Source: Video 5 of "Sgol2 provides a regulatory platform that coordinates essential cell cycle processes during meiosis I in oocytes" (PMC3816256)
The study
The authors ask what the shugoshin protein Sgol2 does during the first meiotic division of mouse oocytes. They inject Sgol2-knockout oocytes with mRNA for normal Sgol2 or for versions with point mutations in particular interaction sites, and film them live.

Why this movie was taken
It is one of a set comparing control, knockout and mRNA-injected knockout oocytes. Here a knockout oocyte was injected at the germinal vesicle (GV) stage with mRNA for H150E Sgol2, which carries a substitution in the Mad2 interaction motif. H2B-mCherry (red) marks chromosomes; GFP-MCAK (green) reports the microtubule-depolymerizing kinesin MCAK. Single panel, Z-projected confocal time-lapse. Methods for the live imaging in general: 8 to 16 sections 1.5 or 2.0 µm apart, every 5-10 min for 12-14 h, with automated chromosome tracking. No clock or scale bar is visible in the frames supplied; many file frames are repeats.

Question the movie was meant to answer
How do the chromosomes behave over time in this oocyte, and where and when is GFP-MCAK seen?

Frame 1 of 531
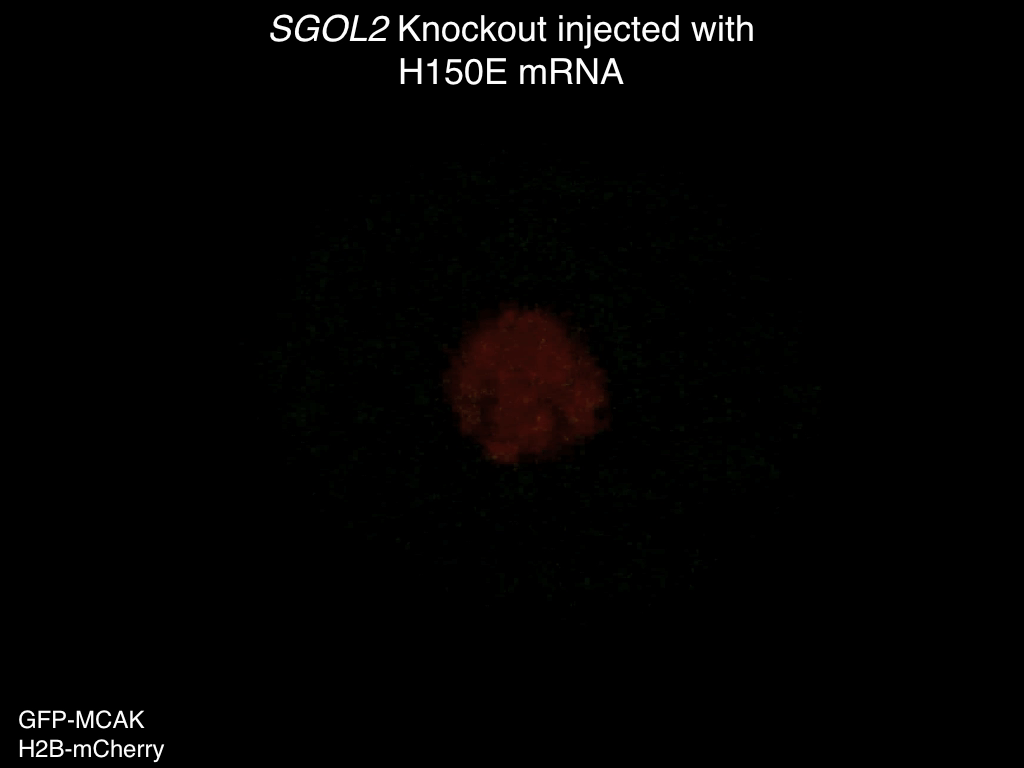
The oocyte is still in prophase I arrest, or only just leaving it, with its germinal vesicle intact. H2B-mCherry fills one rounded nucleus instead of marking separate chromosomes, as expected when surplus tagged histone is held in the nucleoplasm by an unbroken envelope. GFP-MCAK is barely detectable: a faint haze outlines the much larger cytoplasm and a few weak specks overlie the nucleus, too faint to assign to centromeres. The reporter may still be accumulating from injected mRNA.

Normally, maturation breaks down the envelope, the homologous chromosomes condense as bivalents held together by chiasmata, and a spindle bi-orients them over several hours. Separase then cleaves arm cohesin so that homologues part and one set leaves in a polar body. Sgol2 works at the centromere, where it recruits PP2A to shield cohesin from separase so that sister chromatids stay paired for meiosis II. It is also known to bring in MCAK, which depolymerizes microtubule ends and can help correct faulty attachments, and to bind the checkpoint protein Mad2.

Here the only Sgol2 available should be H150E, altered in the Mad2 interaction motif. The test is whether this protein can still bring MCAK to the chromosomes and support orderly congression and segregation.

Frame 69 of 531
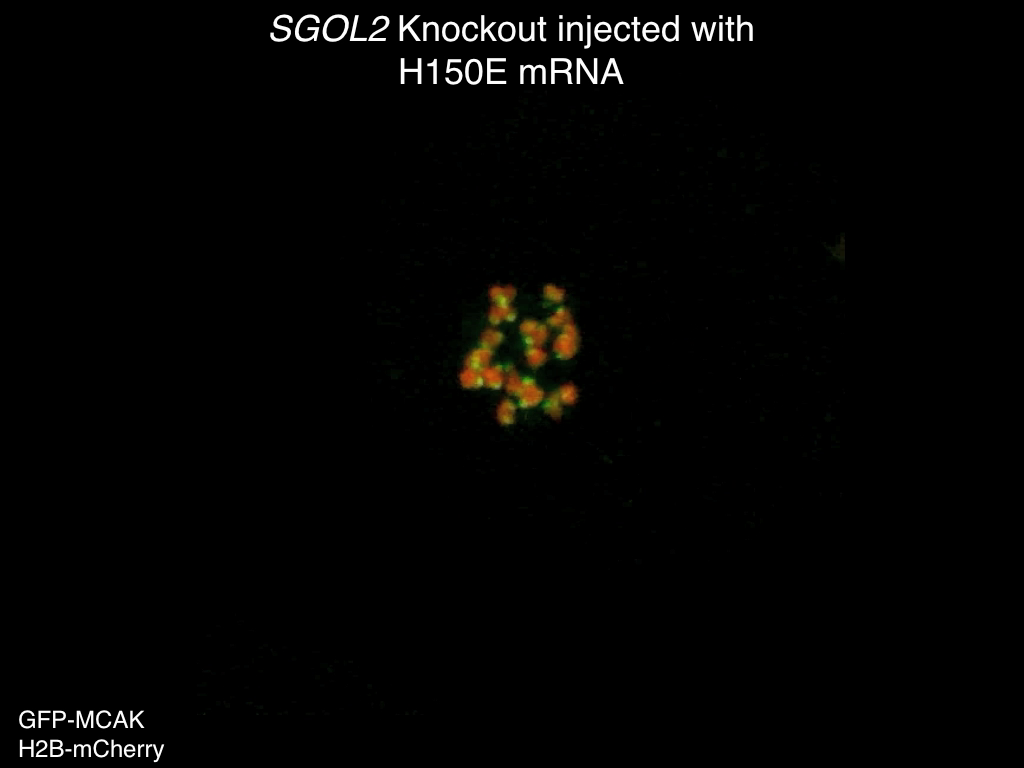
The oocyte has left prophase arrest and entered prometaphase I. H2B-mCherry lost its uniform nuclear fill and resolved into coarse threads, which then compacted into separate bodies, most likely bivalents. This fits Cdk1-driven envelope breakdown, with free histone dispersing as condensin compacts the chromatin. The chromosomes first gathered into a tight group around a clear centre, then spread into the looser, unaligned cluster seen now. In other mouse oocytes, chromosomes form such a belt around the young microtubule mass before bi-orienting, so an assembling spindle is probably pushing them outward, though no marker shows it here.

GFP-MCAK followed condensation: it was scarcely visible on the newly compacted chromosomes, then built up as bright foci on many of them, with weaker signal between. The cytoplasmic haze dropped in a single step, but so did the neighbouring oocyte's haze and the H2B-mCherry signal, so this is an imaging change and not MCAK emptying from the cytoplasm. The foci are probably centromeres, though no centromere marker confirms this. If so, H150E Sgol2 probably still supports MCAK recruitment despite its altered Mad2 motif, because the same study's uninjected knockout oocyte shows no comparable foci.

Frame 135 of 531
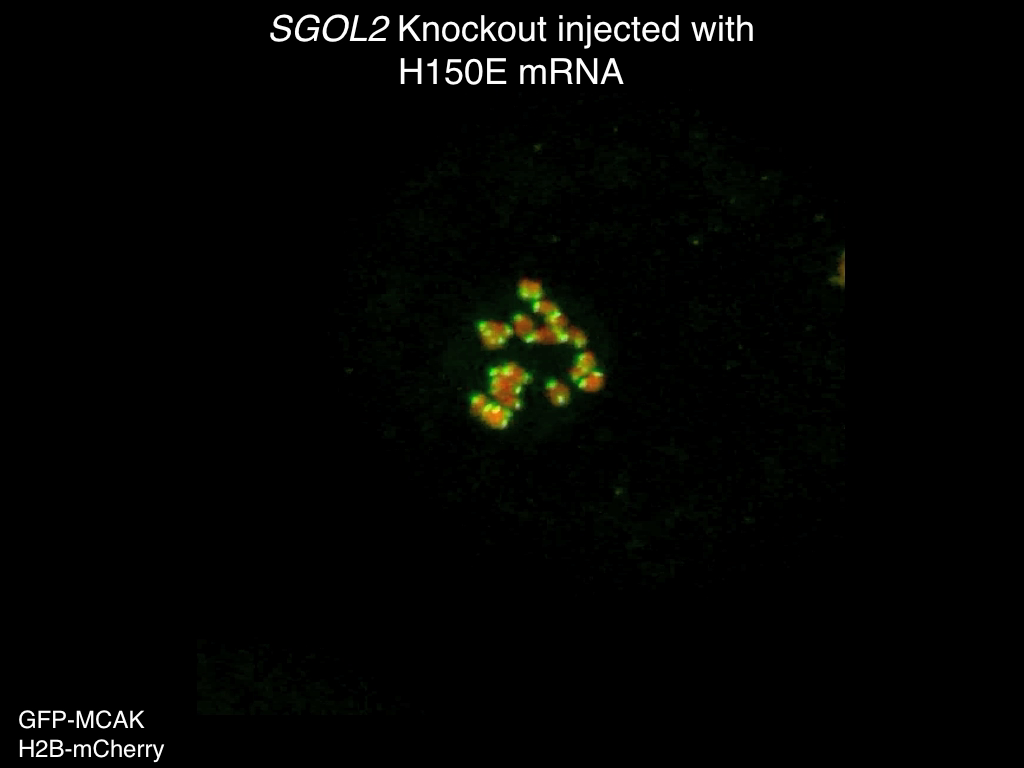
The oocyte is still in prometaphase I: its chromosomes are moving around but have not formed a metaphase plate or separated. They first spread into a rounded array of individual bodies, then regrouped into clusters and a curved row bordering an open centre. In other mouse oocytes, bivalents ride on the surface of the microtubule ball as it elongates into a bipolar spindle, which probably explains this. A rotating array could look similar in projection.

GFP-MCAK kept accumulating, and its foci sharpened, often as pairs or clusters at opposite edges of one chromosome body. That is where a bivalent's two homologous centromere pairs should lie, strengthening both the bivalent and centromere readings. MCAK there could help release faulty attachments, but error correction itself is not visible.

A faint GFP-MCAK halo now extends beyond the chromosomes, perhaps the spindle region, and the cytoplasmic haze has partly returned, so continuing translation of the injected mRNA may contribute to the brightening.

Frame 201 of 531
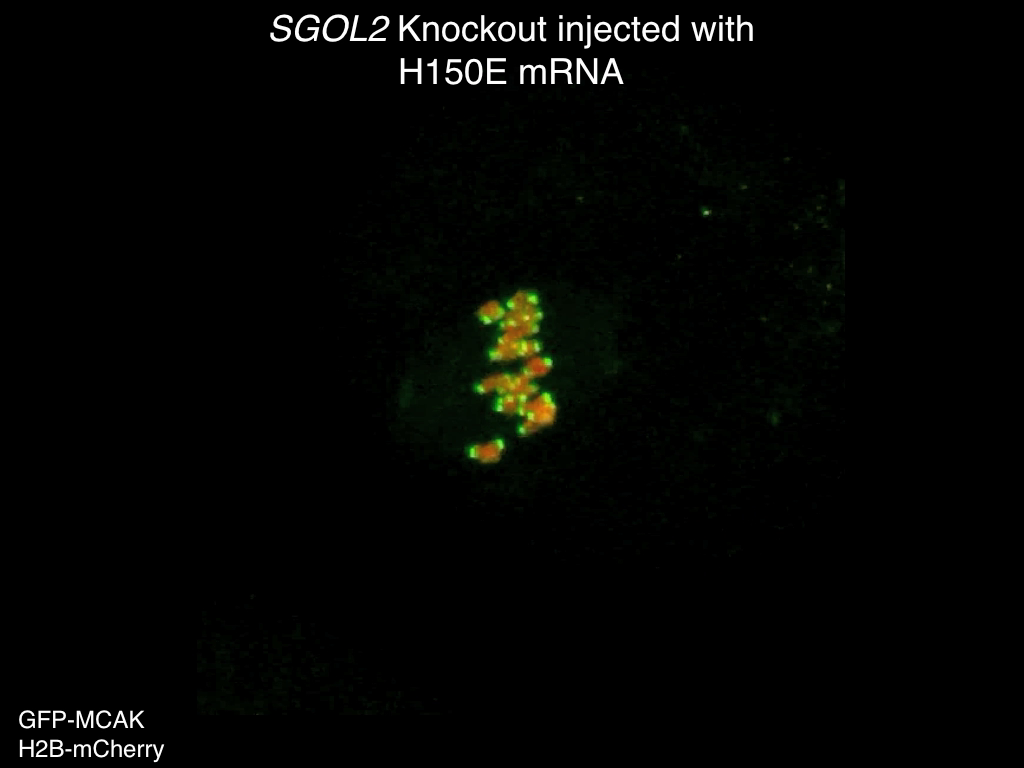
The oocyte has bi-oriented most of its bivalents and is drawing them into a metaphase I plate. They first opened out into well-separated bodies, then turned until most lay nearly parallel, with GFP-MCAK foci at both ends. Many looked stretched along that axis, as expected when microtubules pull homologous centromeres toward opposite poles while chiasmata resist. One outlying bivalent lay toward one pole, but no such outlier remained soon afterward. The broad band then narrowed markedly late in the interval, though a bivalent at the plate's edge is still slightly apart.

The GFP-MCAK halo lengthened along the same axis and now extends on both sides of the plate, strengthening the spindle reading, although tubulin is unlabelled.

MCAK stays at the presumed centromeres throughout alignment. In the same study's uninjected knockout, GFP-MCAK fills the spindle without such foci, so their presence here probably depends on H150E Sgol2. Knockout bivalents still gather into a plate, so congression alone does not show rescue, although they look more drawn out than those here. Homologues have not separated, so cohesin protection remains untested.

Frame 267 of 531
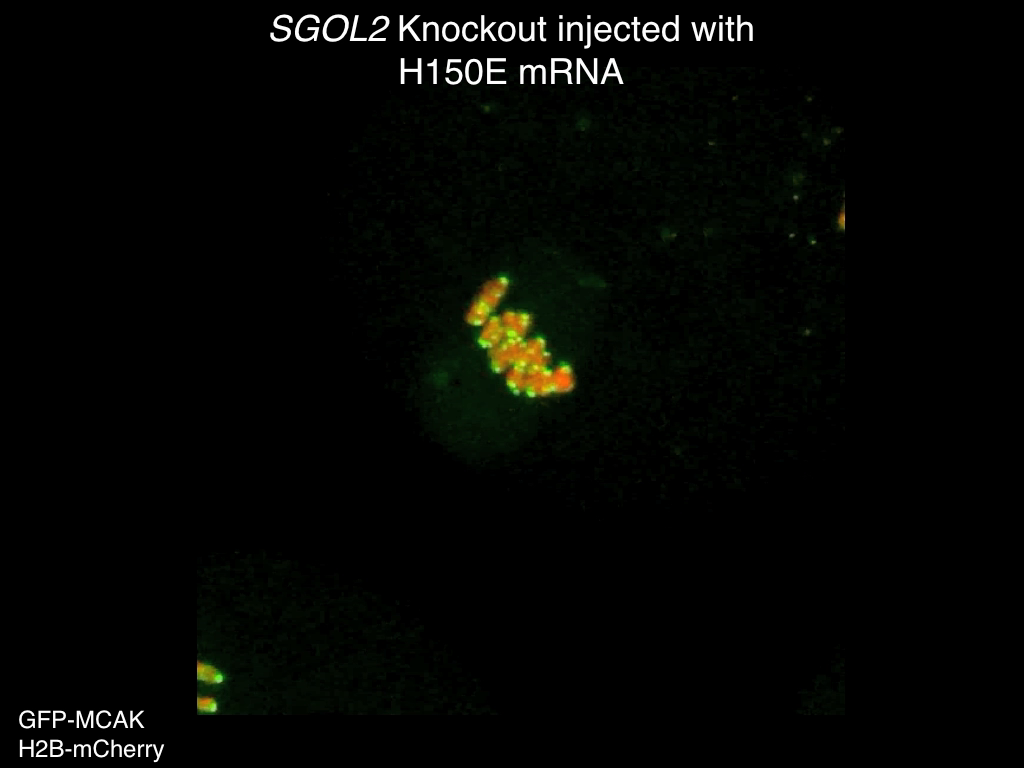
The oocyte is holding metaphase I while its bivalents make final position adjustments; homologues have not separated. Individual bivalents still strayed to either side of the plate, and one stayed apart at its end through much of the interval, so the earlier narrowing was not final. Late on, they closed into a more compact row. This probably reflects microtubule pulling and pushing forces that continually rebalance each bivalent between the poles.

The plate and GFP-MCAK halo tilted together, suggesting that the whole spindle rotated. One end bivalent now looks markedly elongated along the spindle axis, with MCAK at its ends, consistent with chiasmata resisting poleward tension. Persistent MCAK foci show that alignment does not displace it from the presumed centromeres.

Chromosomes newly visible at the field edges probably belong to neighbouring oocytes, not bivalents lost from this one. Cohesin protection and Mad2-dependent timing remain unresolved.

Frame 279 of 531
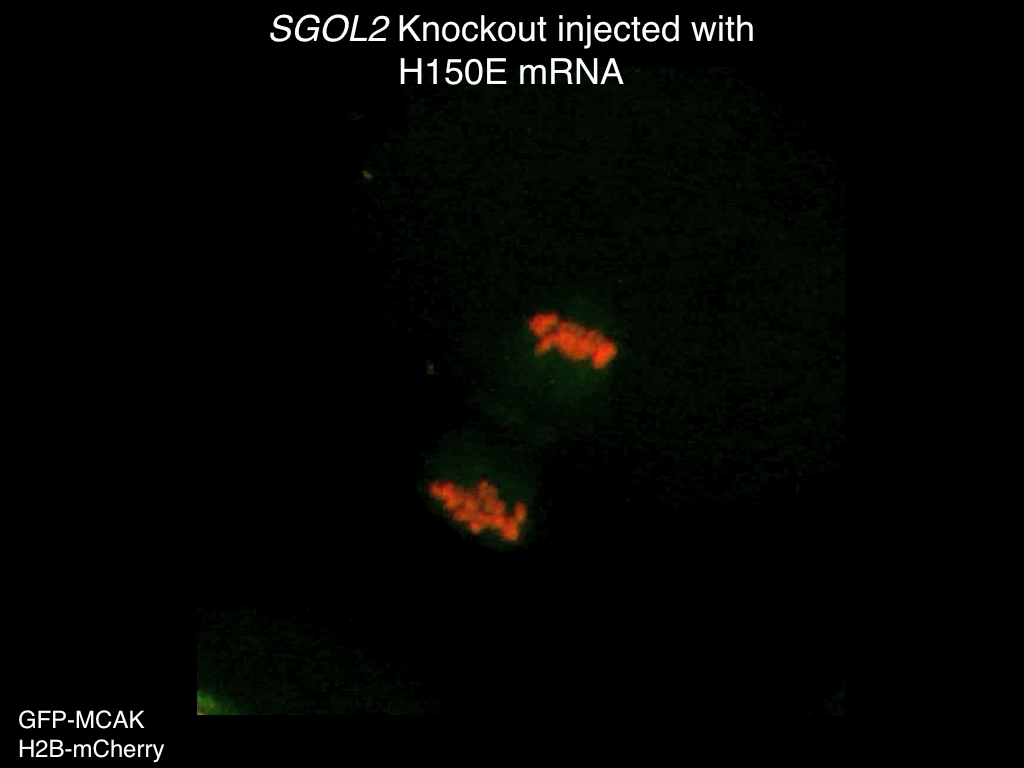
The oocyte has entered anaphase I: its homologues have separated and move toward opposite poles as two groups. They first parted by a narrow gap with MCAK foci still on both groups, then drew far apart with no obvious laggard. Such near-synchronous release fits APC/C activating separase, which cleaves the arm cohesin that maintained chiasmata. This confirms that the bivalents were bi-oriented.

GFP-MCAK foci weakened as the groups parted, then vanished from the chromosomes. A neighbouring oocyte at the field edge still shows GFP signal, so a detection failure is unlikely. Falling Cdk1 activity, Aurora kinases leaving centromeres or loss of Sgol2 could each release MCAK; none is labelled. Diffuse GFP-MCAK remains around each group, and a faint, broken band crosses the gap between them, probably the first sign of the spindle midzone.

The outer group already lies in a rounded lobe beyond the main cytoplasm, narrowed where the faint band sits, so polar body extrusion is probably under way. Both groups stay compact without obvious scattering, but paired sister chromatids cannot be distinguished from single ones, so centromeric cohesin protection remains unresolved.

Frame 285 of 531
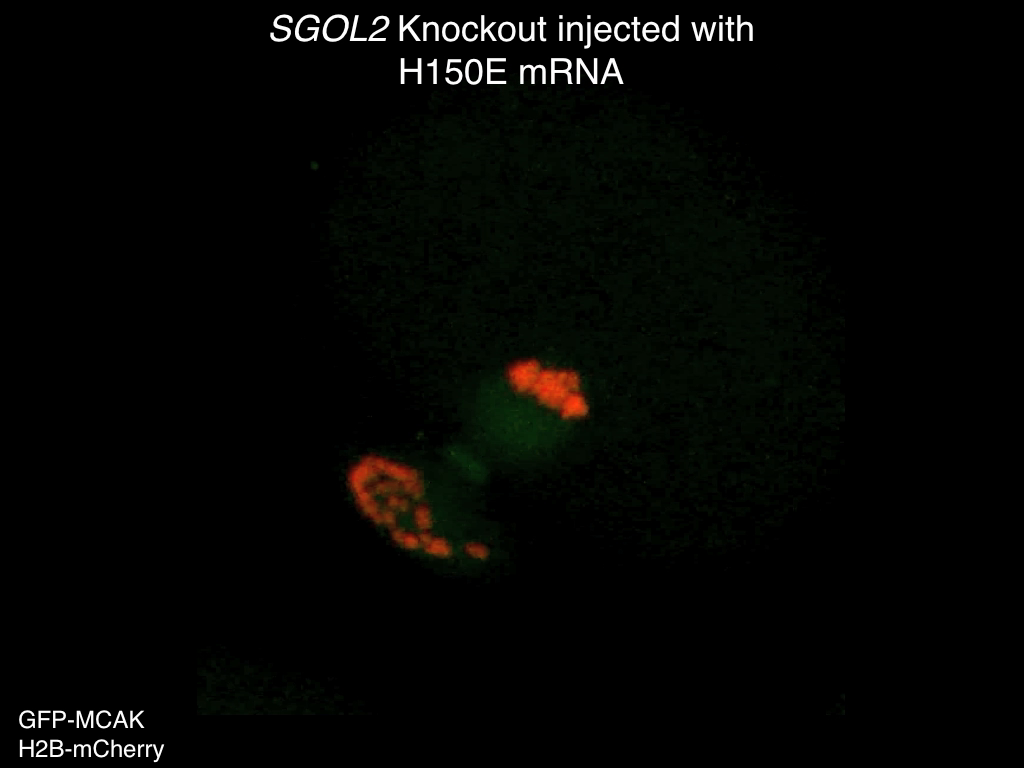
The oocyte is moving from late anaphase into telophase I and appears to be extruding its first polar body: one homologue set lies in a small, faintly outlined lobe at the edge of the much larger cytoplasm. The two sets are about as far apart as before, so poleward separation is largely done.

GFP-MCAK stays off the chromosomes and has concentrated into a short bar between the sets, across the spindle axis, with haze on the oocyte side. This is probably the spindle midzone, or an early midbody, where antiparallel microtubules are bundled as the cortex constricts; neither tubulin nor the contractile ring is labelled.

The sets now behave differently. The oocyte's chromosomes pack tightly, while the polar body's have loosened into an open ring of distinct bodies, one set apart. Weakening microtubule attachment could explain this, as could a rotated view of the set. The loosening alone does not show that sister chromatids have parted, and the retained set shows no scattering.

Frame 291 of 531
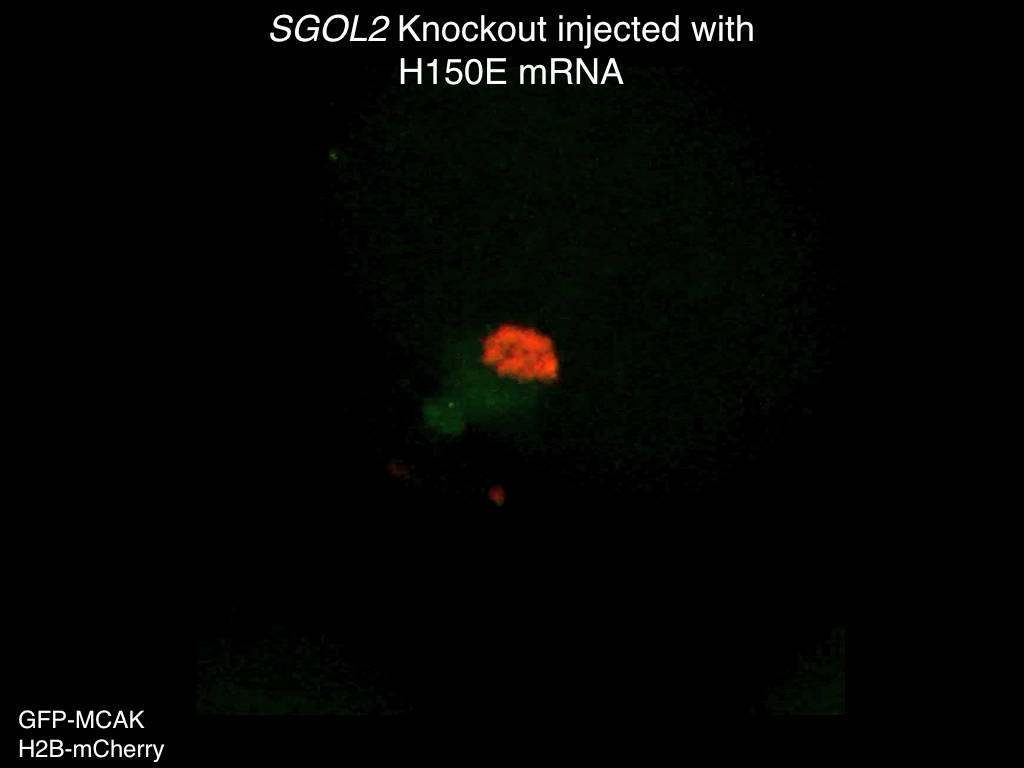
The oocyte is progressing through telophase I, with its retained homologue set still compact beside the spindle remnant. Most of the polar body's chromosomes disappeared in a single step, leaving two dim bodies. Chromatin is not destroyed that fast, so the polar body has probably moved largely outside the imaged depth as the division axis tilted or the chromosome-tracking stack shifted. The retained set now looks broader, with a slightly open centre, as a disc turned toward the viewer would. That favours tilting and strengthens the rotated-view explanation for the polar body's earlier open ring, although slight loosening of the set is possible.

GFP-MCAK has changed from a bar into a brighter, rounder patch with one small bright speck, while haze still links it to the oocyte's chromosomes. Midzone microtubules are probably being gathered into a midbody as the cortex constricts, but tilting could also round the bar. MCAK has not visibly returned to the chromosomes, and sister pairing remains unresolved.

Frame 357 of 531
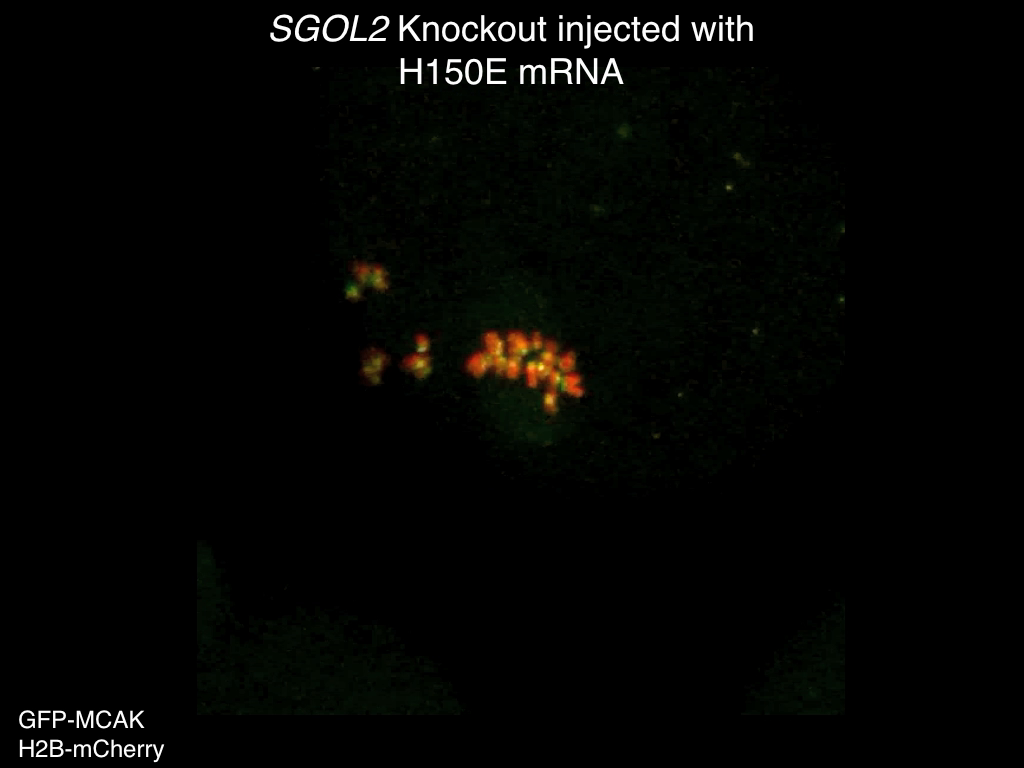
The oocyte has gone from telophase I into meiosis II without re-forming a nucleus, and its retained chromosomes are now congressing toward a metaphase II plate. The compact set first loosened, then opened quickly into distinct bodies before gathering more slowly into an irregular band and the narrower row seen now, with one body still hanging off its edge.

GFP-MCAK returned to the chromosomes as they individualized. Rising Cdk1 activity probably rebuilt the centromeric binding platform and drove assembly of a second spindle; faint GFP-MCAK halos on both sides of the row fit its two halves.

Meanwhile chromatin appeared over the midbody-like patch, and a string of MCAK-bearing bodies briefly spanned the space between it and the oocyte's set. The patch's MCAK cap then faded, and its chromatin came to lie against the end of the gathering row. Polar body chromosomes overlying the division site probably explain this, but some could have rejoined the oocyte or been left between the cells; projection cannot separate these. The outlying clusters seen now, also with MCAK foci, are probably polar body chromosomes too.

Stable alignment requires sister centromeres to be pulled against each other, so the orderly row favours paired dyads, and hence centromeric cohesin surviving anaphase I. In Sgol2-deficient oocytes, Rec8 cohesin disappears from arms and centromeres together at anaphase I onset (PMC8629431). Pairing here is inferred, not resolved.

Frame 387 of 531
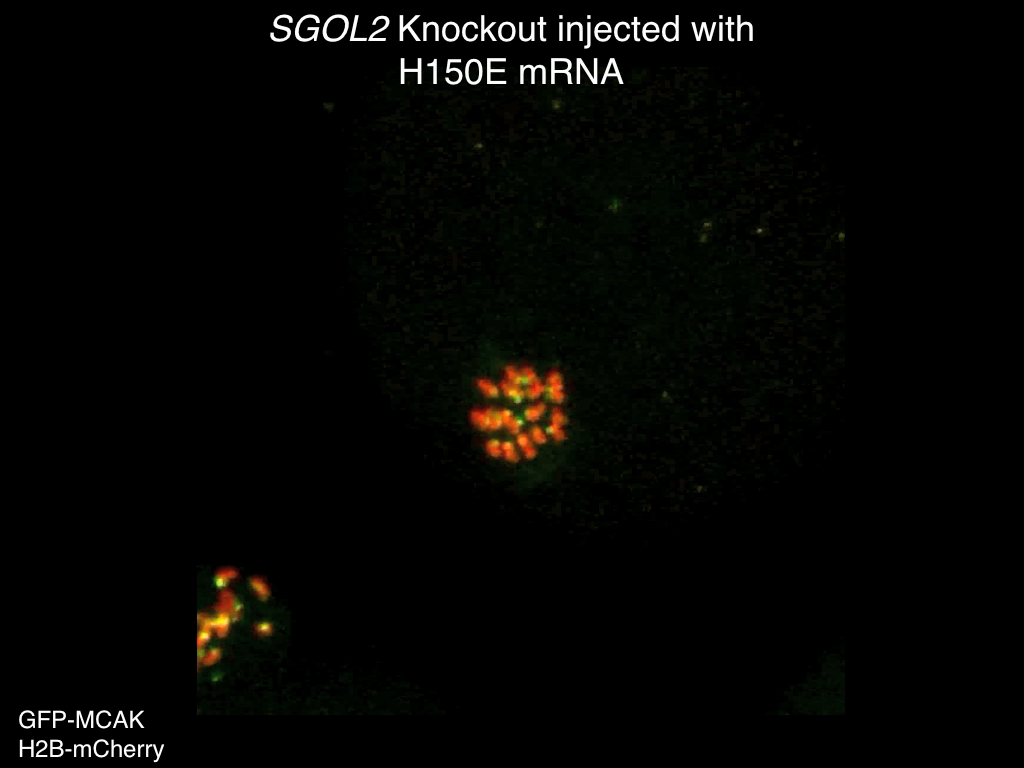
The oocyte remains in meiosis II without separating its chromosomes, and its row has opened into a rosette. Around an open centre, many chromosomes point outward with GFP-MCAK foci toward the middle, as expected if centromeres engage the spindle while arms are pushed outward. The spindle probably turned so that the plate is seen face-on; a partial return to a prometaphase belt could look similar, so stable alignment is less certain than the earlier row suggested. The array has since resolved into several rows, with weak GFP-MCAK haze at opposite sides, perhaps as the spindle tilts again.

Roughly twenty bodies can be made out, but overlap makes the count weak evidence. The form of the set says more: it resembles the rosette of the same study's knockout oocyte given normal Sgol2, whereas with N54A Sgol2, altered at another interaction site, many small bodies stay scattered in meiosis II. This modestly strengthens the case for paired dyads and preserved centromeric cohesin.

The presumed polar body chromosomes faded gradually, probably through leaving the imaged depth or degenerating. The chromosomes newly entering beside the oocyte coexisted with them and lie in a small rounded lobe on a neighbouring oocyte's cytoplasm, so they are probably that oocyte's polar body.

